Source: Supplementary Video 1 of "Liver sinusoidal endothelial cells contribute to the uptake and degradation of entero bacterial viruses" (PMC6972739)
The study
The authors give T4 bacteriophages, used as a model virus, to primary cultures of freshly isolated rat LSECs and test how the cells handle them, using live imaging and radiolabelled phages.

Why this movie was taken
It is the live-imaging part. Cells were first given a 15 min pulse of AF647-FSA (fluorescent formaldehyde-treated albumin), washed and incubated 1.5 h more, to mark late endosomes and lysosomes. Phages carrying GFP in the capsid were then added. Green should be GFP-phage and red/orange AF647-FSA, with overlap yellow; the file's caption gives no colour key, so this is inferred. Single panel, apparently one cell. Widefield deconvolution microscopy, probably maximum projections of a z-stack about 8 µm deep. 13 frames, 5 min apart, printed clock 20 to 80 min (zero presumably phage addition). Scale bar 5 µm. Whether display contrast is constant between frames is not stated.

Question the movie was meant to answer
Where is the phage signal relative to the FSA-marked compartments, and does this change over time?

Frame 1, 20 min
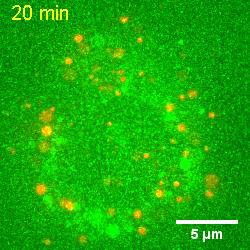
Liver sinusoidal endothelial cells line the liver's capillaries and act as scavengers, clearing macromolecules and small particles from blood by rapid receptor-mediated endocytosis. In these cells, FSA is known to be taken up mainly through stabilin receptors and clathrin-coated vesicles, then passed through early endosomes to lysosomes for degradation [PMC8542980]. The earlier FSA pulse and chase therefore mark the end of that route. The experiment asks whether T4 phages, whose heads are only about 0.1 µm across, are delivered there too.

At 20 min, the cell holds dozens of FSA-loaded vesicles, up to about 1 µm wide, mostly surrounding a sparsely filled central region that is probably over the nucleus. GFP-phage signal is already concentrated in several patches and rounded bodies among them. The largest bodies, about 1 µm across, probably hold many phages in endosomes, although clusters still at the surface cannot be excluded. Most of these bodies have little FSA, and several lie directly beside an FSA vesicle, so the concentrated phage appears not to have reached the marked compartments. About three quarters of FSA vesicles are no brighter in GFP than the haze around them, perhaps free phage plus autofluorescence, and distinct GFP overlaps FSA no more than chance would give. A few vesicles, including a large one on the left flank, stand out slightly, so early delivery to a small minority is possible.

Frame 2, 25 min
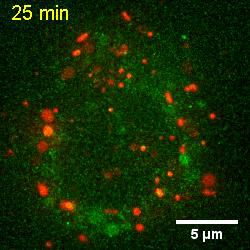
Most of the FSA-loaded late endosomes and lysosomes probably still hold little phage, but a minority are beginning to gain it. Above their local background, the vesicles at the lower left and lower right and a few small ones near the nucleus are now clearly brighter in GFP than at 20 min, and the large left-flank vesicle still carries both signals. Most other FSA vesicles show almost none, which argues against bleed-through, though autofluorescence or stacking in depth remain possible. Distinct GFP now overlaps FSA about twice as often as chance would give, so delivery has probably started.

The GFP haze fell four- to fivefold, inside and outside the cell. An extended phage patch at the lower edge kept its brightness above the haze, so bleaching or a uniform display change is unlikely to be the main cause. Loss of free phage or a changed background level fits better, and the fall cannot be read as uptake or degradation.

The main phage bodies persist and are still largely separate from FSA. One remains beside an FSA vesicle after both shifted about 0.3 µm, compatible with docking before fusion, but neighbours shifted similarly. Other FSA vesicles moved up to about 1 µm, probably along microtubules; their elongated shapes may reflect movement during z-stack acquisition.

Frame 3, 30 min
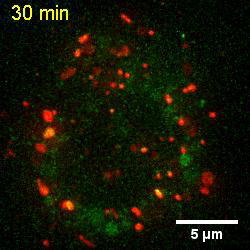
A small set of FSA-loaded late endosomes and lysosomes probably now contains phage. The large vesicle on the left flank, one at the lower left and one at the lower right have each gained GFP above their local background since 25 min, by roughly 1.4- to 1.8-fold, although GFP haze fell again across the field. FSA vesicles of similar brightness, including the left-flank vesicle's neighbour, gained little such signal, which argues against simple bleed-through. At the lower left, GFP lies to one side of the FSA body, so this could be partial mixing after fusion or two vesicles touching. Because the vesicles themselves brightened while the large phage bodies did not, the gain is probably new delivery rather than older cargo becoming clearer as the haze cleared.

Most phage still lies outside the marked compartments. The body on the right stays beside its FSA vesicle without visible mixing, so contact alone has not led to fusion in 10 min. A small FSA vesicle on the left flank has closed on its larger neighbour, perhaps docking, while others have become elongated, probably from movement or tubulation.

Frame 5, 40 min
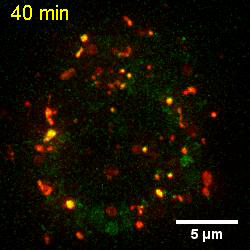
Phage is probably now reaching, or accumulating in, many FSA-marked late endosomes and lysosomes. GFP rises further by 35 min and strongly by 40 min in vesicles near the top, above the nucleus and on both flanks, so the strongest GFP signal now coincides with FSA, and distinct GFP overlaps it several times more than chance would give. Simple brightening of the display would also raise the haze, which instead fell, and would brighten the separate phage bodies, which it did not; lysosomal autofluorescence remains possible. Several FSA vesicles, including the large pair on the right edge, gained little, so delivery seems uneven.

At the lower left, the GFP and FSA domains seen side by side at 30 min have become one compact body, favouring mixing after fusion, though stacking in depth could look similar.

The two large phage bodies keep most of their 30 min brightness, so they cannot have supplied much of the new cargo; smaller endosomes below detection probably did. The right-hand body remains separate, but its FSA neighbour gained some GFP, perhaps through brief fusion. Other FSA compartments extend thin processes, suggesting active tubulation.

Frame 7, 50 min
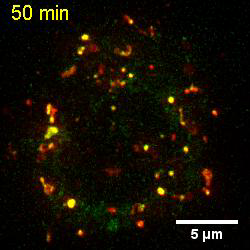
Phage probably keeps building up in the FSA-marked late endosomes and lysosomes, and more of them now receive it. The typical FSA vesicle's GFP relative to FSA has about doubled since 40 min, with rises on both flanks and above the nucleus. FSA in single vesicles changed by only a few per cent, so the shift mainly reflects GFP gain rather than FSA degradation or bleaching. The brightest vesicles are nearing the display limit, so their further gain can no longer be judged.

The right-hand phage body loses most of its signal between 40 and 45 min, and its FSA neighbour makes its largest single-interval GFP gain at the same time, roughly three times that of the intervals either side. This fits content transfer by fusion, perhaps completing the contact seen since 20 min. No merging was caught, the gain is smaller than the loss, and the body could also have dispersed or left the imaged depth. The lower phage body persists, so general fading alone does not explain the loss.

Within the FSA cluster above the left-flank vesicle, GFP rises first in a lower bead, then in the upper part, while an adjoining lobe stays GFP-poor. Such uneven gain suggests incompletely mixed compartments and argues against uniform display brightening. Several isolated FSA vesicles still show little phage.

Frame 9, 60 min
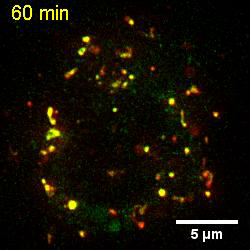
Phage is probably still spreading through the FSA-marked late endosomes and lysosomes, now reaching compartments that held little at 50 min. The elongated vesicle at the upper left, the cluster above the nucleus and the pair below the left-flank vesicle all gain GFP relative to FSA. The elongated vesicle gains somewhat more toward one end, as if cargo entered locally and had not mixed evenly. FSA brightness in these vesicles holds or rises, so FSA loss does not explain the gain. Several isolated FSA vesicles and the large right-edge body change little, so entry remains selective.

Above the left-flank vesicle, the GFP-poor lobe shrinks by 55 min while its GFP-rich neighbour widens. The bead below pinches off by 55 min and looks joined to that neighbour again at 60 min. Bead and neighbour were already one curved FSA body at 40 min, so this is more likely a single compartment, or a close pair, that separates and reconnects than a first fusion between lysosomes. Such reversible contact could still let cargo pass between its parts.

GFP is typically dimmed by strong acidity, so its continued rise suggests that delivery outpaces quenching and capsid breakdown. The lower phage body persists faintly, still without FSA.

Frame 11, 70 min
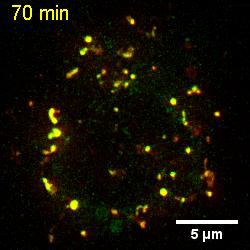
By now the phages have probably reached most of the FSA-marked late endosomes and lysosomes, including former holdouts. The large right-edge body, which had gained GFP only slowly, stays FSA-dominated at 65 min but carries a clearly higher GFP share by 70 min, and several FSA bodies along the lower edge shift the same way. FSA brightness within single vesicles stays nearly constant, so this widespread shift reflects added GFP rather than fading FSA. A few isolated FSA vesicles still gain little, so the change is not uniform.

Cargo also appears to be mixing within compartments. The elongated upper-left vesicle, GFP-rich toward one end at 60 min, is now more even. The bodies above the left-flank vesicle stay joined after reconnecting at 60 min, and the pair below that vesicle becomes nearly continuous, so contacts that could share cargo last at least 10 min in one case. The left-flank vesicle, GFP-rich around a dim centre until 65 min, becomes a compact two-lobed body, perhaps remodelling or changing focus. A curved thin process near the lower edge carries GFP, while a straighter one beside it remains GFP-poor, so tubules may share cargo between lysosomes only selectively. The lower phage body remains faint and unmixed.

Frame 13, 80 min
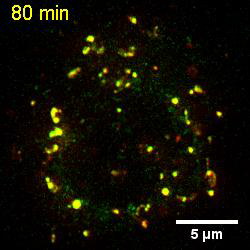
Phage delivery probably continues, with GFP spreading to some of the last holdouts. A small FSA vesicle on the outer left margin, first clearly GFP-positive at 65 min, reaches nearly equal GFP and FSA by 80 min, and bodies in the upper-right cluster also gain. The large right-edge body is now GFP-rich mainly at its top, so its contents remain unevenly mixed. The vesicle just below it was already GFP-rich by 60 min and gains only a little more, so neighbouring compartments fill at different times. A few FSA vesicles still show little GFP. FSA in single vesicles has hardly dimmed, so the shift does not come from losing that marker.

On the left flank, the joined bodies stay connected but regain a shallow waist, and the lower elongated one also narrows. This could precede fission or be passing remodelling; no separation is seen.

The lower phage body is still present at 75 min and almost gone at 80 min, too sudden for gradual fading. A granular GFP patch appears at 80 min beside a curved FSA process about 2 µm off; whether the body moved there, dispersed or left the imaged depth is unclear. Another patch at the far left is visible only at 75 min, so some patches may be surface-bound or drifting aggregates rather than endosomes.

Overall, phage signal shifts from FSA-poor patches into FSA-marked compartments, but overlap alone does not demonstrate degradation.

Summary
Liver sinusoidal endothelial cells clear blood-borne particles by endocytosis and send them through early to late endosomes and lysosomes, marked here by previously internalised FSA. At 20 min, GFP-phage formed patches and rounded bodies that were mostly FSA-poor but often lay beside FSA vesicles; under a heavy haze, distinct GFP overlapped FSA no more than chance. The haze fell sharply by 25 min, when a few FSA vesicles first gained GFP, and by 30 min several carried it clearly. From 40 min GFP became concentrated in many of them, then in more through 60–70 min, while FSA in single vesicles stayed nearly constant. Two large FSA-poor bodies were lost abruptly: the right-hand one between 40 and 45 min, as its FSA neighbour made its largest GFP gain, and the lower one between 75 and 80 min. By 80 min most visible FSA compartments carried GFP, though a few gained little. This sequence probably reflects successive deliveries into existing lysosomes, perhaps with exchange among them. No complete fusion was caught.

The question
The movie largely answers it. Distinct phage signal lies mainly outside the FSA-marked compartments early and mostly within them later: about 14% overlapped FSA at 20 min (the chance level), about half at 30 min, four fifths at 40 min and nine tenths from 50 min. Unequal timing between neighbouring vesicles, almost no GFP in many bright FSA vesicles early, and steady FSA argue against display brightening, bleed-through or FSA loss. Autofluorescence and depth projection could still contribute, the brightest vesicles reach the display limit by about 50 min, and display scaling is not stated. There is no phage-free control, and this is apparently one cell. Overlap supports arrival in late endosomes or lysosomes, but shows neither which of the two nor degradation. Another GFP-labelled phage, K1F, is reported to reach FSA-loaded vacuoles of mouse and human LSECs within an hour [PMC10964407].

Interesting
1. FSA compartments acquire GFP at different times: the lower-left body from 25 min, the right-edge body slowly from 45 min and clearly only by 70 min, a few hardly at all. Lysosomes may differ in fusion competence or access to incoming endosomes. Fairly sure of the difference, unsure of the cause. Test: single-vesicle tracking with Rab7, LAMP1 and pH reporters, plus phage-free controls.

2. Several broad, rounded FSA bodies at 20 min later become narrow, curved or beaded, including the right-edge body, and the total FSA-marked area shrinks by about a fifth while its mean brightness holds. This could be tubulation, fission or membrane recycling during cargo processing. Fairly sure of the shape change, but phage uptake need not be its cause; illumination could be. Test: fast volumetric imaging with a lysosomal membrane marker, with and without phage, at varied light doses.

3. GFP remains bright in presumed lysosomes to 80 min, although EGFP, with a pKa near 5.9, is dimmed by acidity [PMC4207750]. Capsids may resist breakdown, compartments may be weakly acidic, or delivery may outpace loss. Low certainty. Test: pulse-chase phages carrying an acid-stable dye alongside GFP, bafilomycin or protease inhibitors, and electron microscopy.

